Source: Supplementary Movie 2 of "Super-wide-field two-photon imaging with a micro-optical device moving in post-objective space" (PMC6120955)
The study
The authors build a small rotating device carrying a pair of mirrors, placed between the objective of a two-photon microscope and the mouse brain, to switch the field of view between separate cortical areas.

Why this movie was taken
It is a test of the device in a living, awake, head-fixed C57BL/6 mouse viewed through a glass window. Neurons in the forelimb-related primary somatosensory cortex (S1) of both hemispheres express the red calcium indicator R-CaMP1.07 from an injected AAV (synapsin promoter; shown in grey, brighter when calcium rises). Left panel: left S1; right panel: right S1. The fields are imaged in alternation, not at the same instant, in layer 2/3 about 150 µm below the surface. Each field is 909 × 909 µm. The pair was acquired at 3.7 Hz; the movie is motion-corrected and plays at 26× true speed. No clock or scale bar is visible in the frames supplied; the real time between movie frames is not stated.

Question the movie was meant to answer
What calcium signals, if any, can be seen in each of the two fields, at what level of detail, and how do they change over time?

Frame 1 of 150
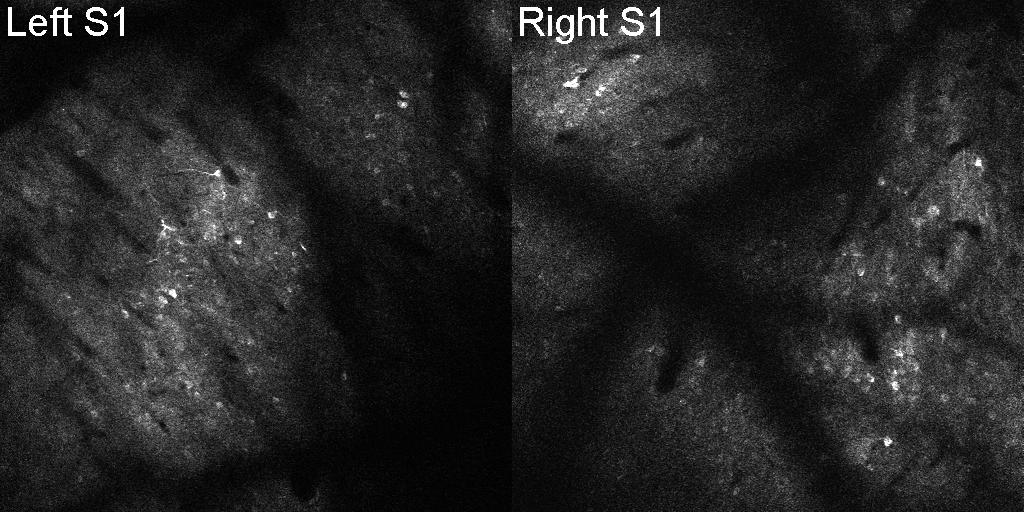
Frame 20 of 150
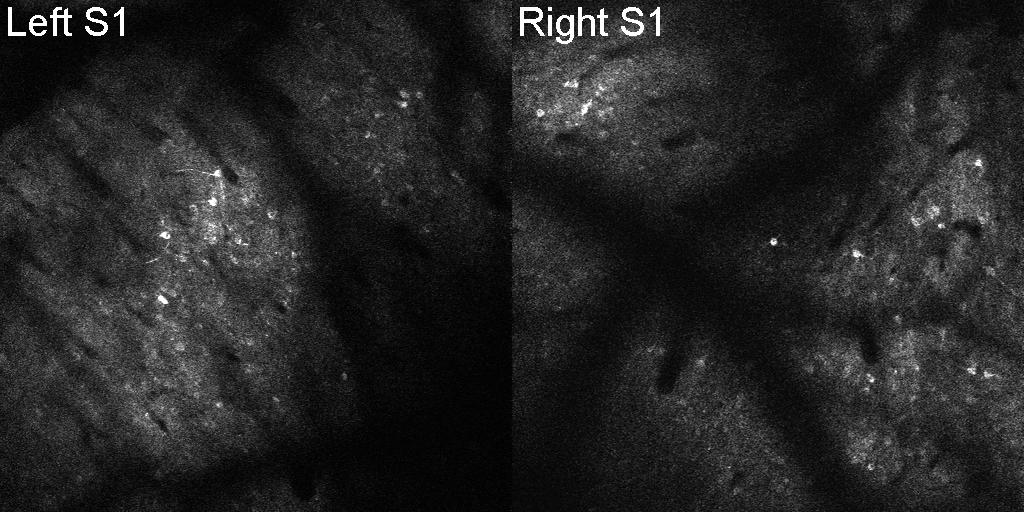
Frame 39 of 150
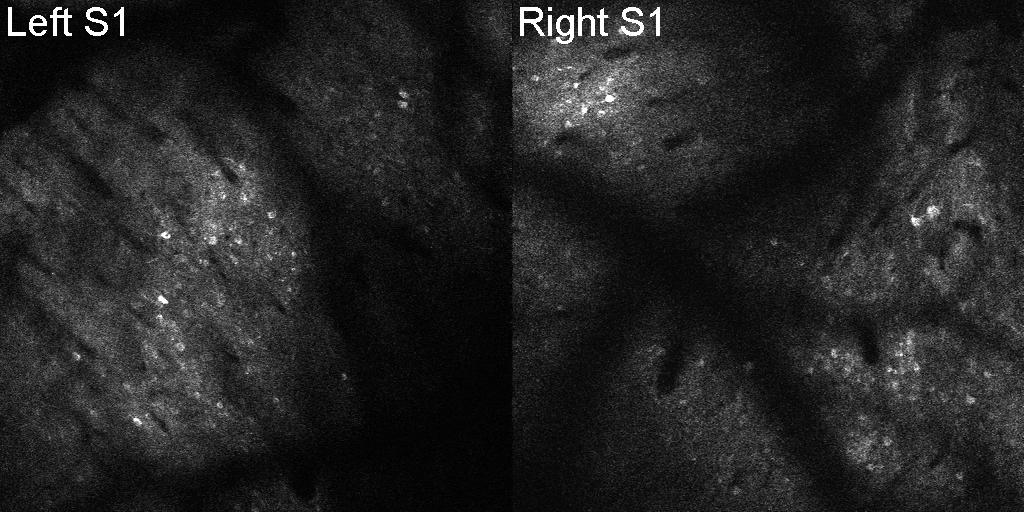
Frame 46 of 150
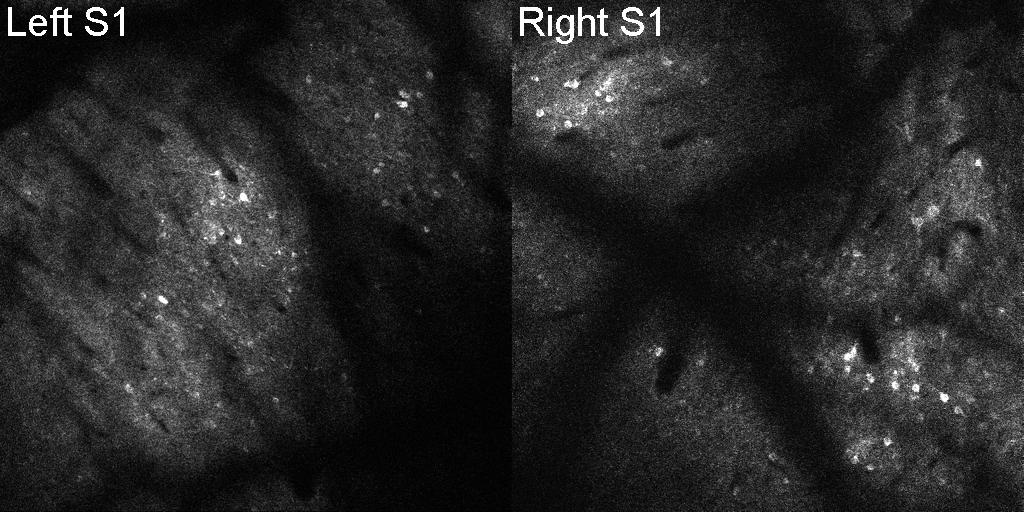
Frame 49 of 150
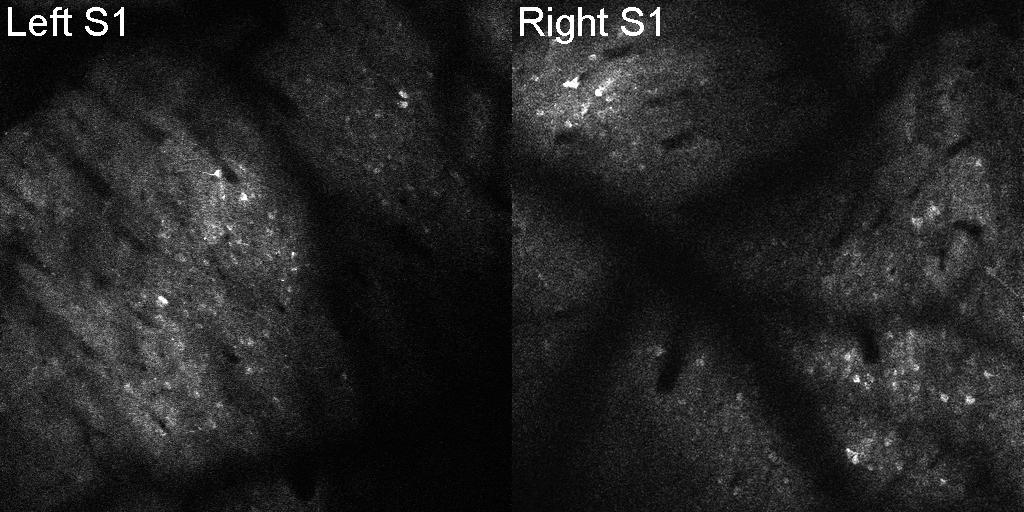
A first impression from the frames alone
Soma, Y-shaped branch and curved process light in different combinations. Seen: the Y-shaped piece stands out at 1 and 89-90 with little distinct soma. The curved process is bright at 26 and 30 while the soma is faint. The soma is bright at 18, 39, 68-69 and 137 with the process faint or missing. All light together at 77. This weakens the earlier reading that they are one neuron lighting as a unit. Inference: either two or three cells overlap here, or calcium rises separately in compartments of one cell, such as a local dendritic event. Small tilts in depth could select one piece, although several of these frames precede the main depth shift and vessels look steady.

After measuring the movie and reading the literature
Overlapping neurons probably posing as one
What looks like one branched neuron with parts that flash separately is more likely a cell body overlapped by branches of other neurons, although one branch shares some of its flashes with that cell body.

The test that would settle this, tracing the branches in a depth stack, cannot be run on this movie. What follows concerns one site in one mouse.

The observation holds. Cell body, Y piece and curved process have reliable but different traces. Of 8 soma peaks, the Y was quiet in 3 and the process in 2. Of 10 process peaks, the soma was quiet in 4; of 7 Y peaks, in 3. By contrast the near end of the process was never quiet when its far end peaked (0 of 10). Motion is an unlikely cause: residual shifts are at most 0.1 pixel and low correlations survive regression on motion and depth proxies. One detail was wrong: at frame 77 the Y is weak.

The Y is best read as another neuron's branch. Its rises are unrelated to those of the soma (0.02) or process (0.04), and it has its own shape in maps of activity.

The process is harder. Evidence for another neuron: it belongs to an X-shaped tree centred away from the soma, and during soma events at 66-69 and 135-138 the soma's own left arm lights (z 5.2, 3.4) while the process stays at .25 and .00. Evidence for the same cell: rises in soma and process coincide more than chance (0.33, above all 139 time shifts). Only 2.3% of 17,205 other pairs reach that, none of 186 other spots matches it for this soma, and it persists without any one shared event. In the rises at 3, 77 and 99 the process lights continuously up to the soma edge along with the left arm. Shared input to two cells, or one cell with partly independent dendrite and soma, could both do this.

I therefore put three overlapping neurons at about 70%, down from 87%, and soma plus process as one partly coupled cell at about 20%. The first reader's statement that either cells overlap or compartments act separately is fair; the overlap branch is favoured, and the mechanism is untested.

The source paper does not discuss this structure in the passages read. It reports 9-12 µm axial resolution and removal of apical dendrites from layer 2/3 data. Fig. 4f appears to show separate components here, but 4g could not be matched to the movie. Contamination by neighbouring dendrites is published (PMC8815790). The other movie opened does not resolve thin processes. This is mainly a caution against reading a projected shape as one neuron.

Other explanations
(1) Soma and process are one cell with partly independent calcium, Y another cell: about 20%. For: everything under AGAINST above. Against: process quiet in 2 of 8 soma peaks and soma quiet in 4 of 10 process peaks; a left arm that follows the soma while the process does not; X-shaped tree centred away from the soma. Strong within-cell coupling is published for layer 5 (PMC6974354), a different cell type and indicator.
(2) All three pieces one cell, fully compartmentalised: about 3%. Against: Y rises unrelated to both (0.02, 0.04).
(3) Y and process share a parent: about 3%. Against: rise r 0.04; process quiet in 3 of 7 Y peaks.
(4) Two different cells (soma and process) that share input, which is a version of the best reading and would explain the coupling; untested.
(5) Axial tilt or motion as the main cause: about 2%. Correlations persist after regression on shift and depth proxies, but the proxy is crude.
(6) Noise, clipping or display scaling: below 1%; reliability 0.97-0.99.

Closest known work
Nearest opened paper: PMC8815790: laterally or axially adjacent neurons, axons and dendrites put false transients into a soma's trace, with an example from a dendrite. Same: a process beside a soma with its own transients. Differs: a software method; no claim on soma-process coupling. Left as new: nothing general, only one more example, plus an unexplained weak soma-process coupling at one site.
PMC6120955 (source, opened): same field; demixes overlap and filters dendrites out.
PMC10192216 (opened): apical dendrite segments 'often intersect'; pair correlations used to judge whether segments are one process.
PMC6974354 (opened): sibling tuft branches of single layer 5 V1 cells r=0.92; soma-dendrite coupling strong but asymmetric, with at least 40% of somatic transients attenuating along trunk and distal dendrites, so a somatic event missing from a dendrite does not alone prove separate cells. Here the process is close to the soma, not distal.
PMC6664352 (opened): review of somatic and dendritic calcium signals, including dendritic regenerative events.
PMC10515957, PMC5871355 (abstracts only): demixing methods.

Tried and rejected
NMF failed on a library version error. Parent somata of the Y and process were not found. Fig. 4g traces could not be matched to the movie. My first argument that 12.5% of spot pairs exceed r=0.32 was too weak: among spots with strong signals 23% do, but rises are far more selective. Within-cell controls are imperfect: the cell at (231,191) gives 0.60-0.83 but is dominated by one long event; the soma's own left arm gives only 0.32 at one spot, 0.73 over pixels chosen from the soma map (0.81 noise-corrected) and 0.48 for a geometrically drawn line with local background removed. The left arm also rose without the soma in 127-129 (z 3.1), so its line is contaminated by neighbours. The process NW arm is shared (r 0.50 with soma), and the Y lower arm correlates 0.23 in rises with the soma; ownership near (245,157) is unsettled. Process far arms hold out weakly. A spot beside the cell at (240,239) gave r=0.11; identity not traced.

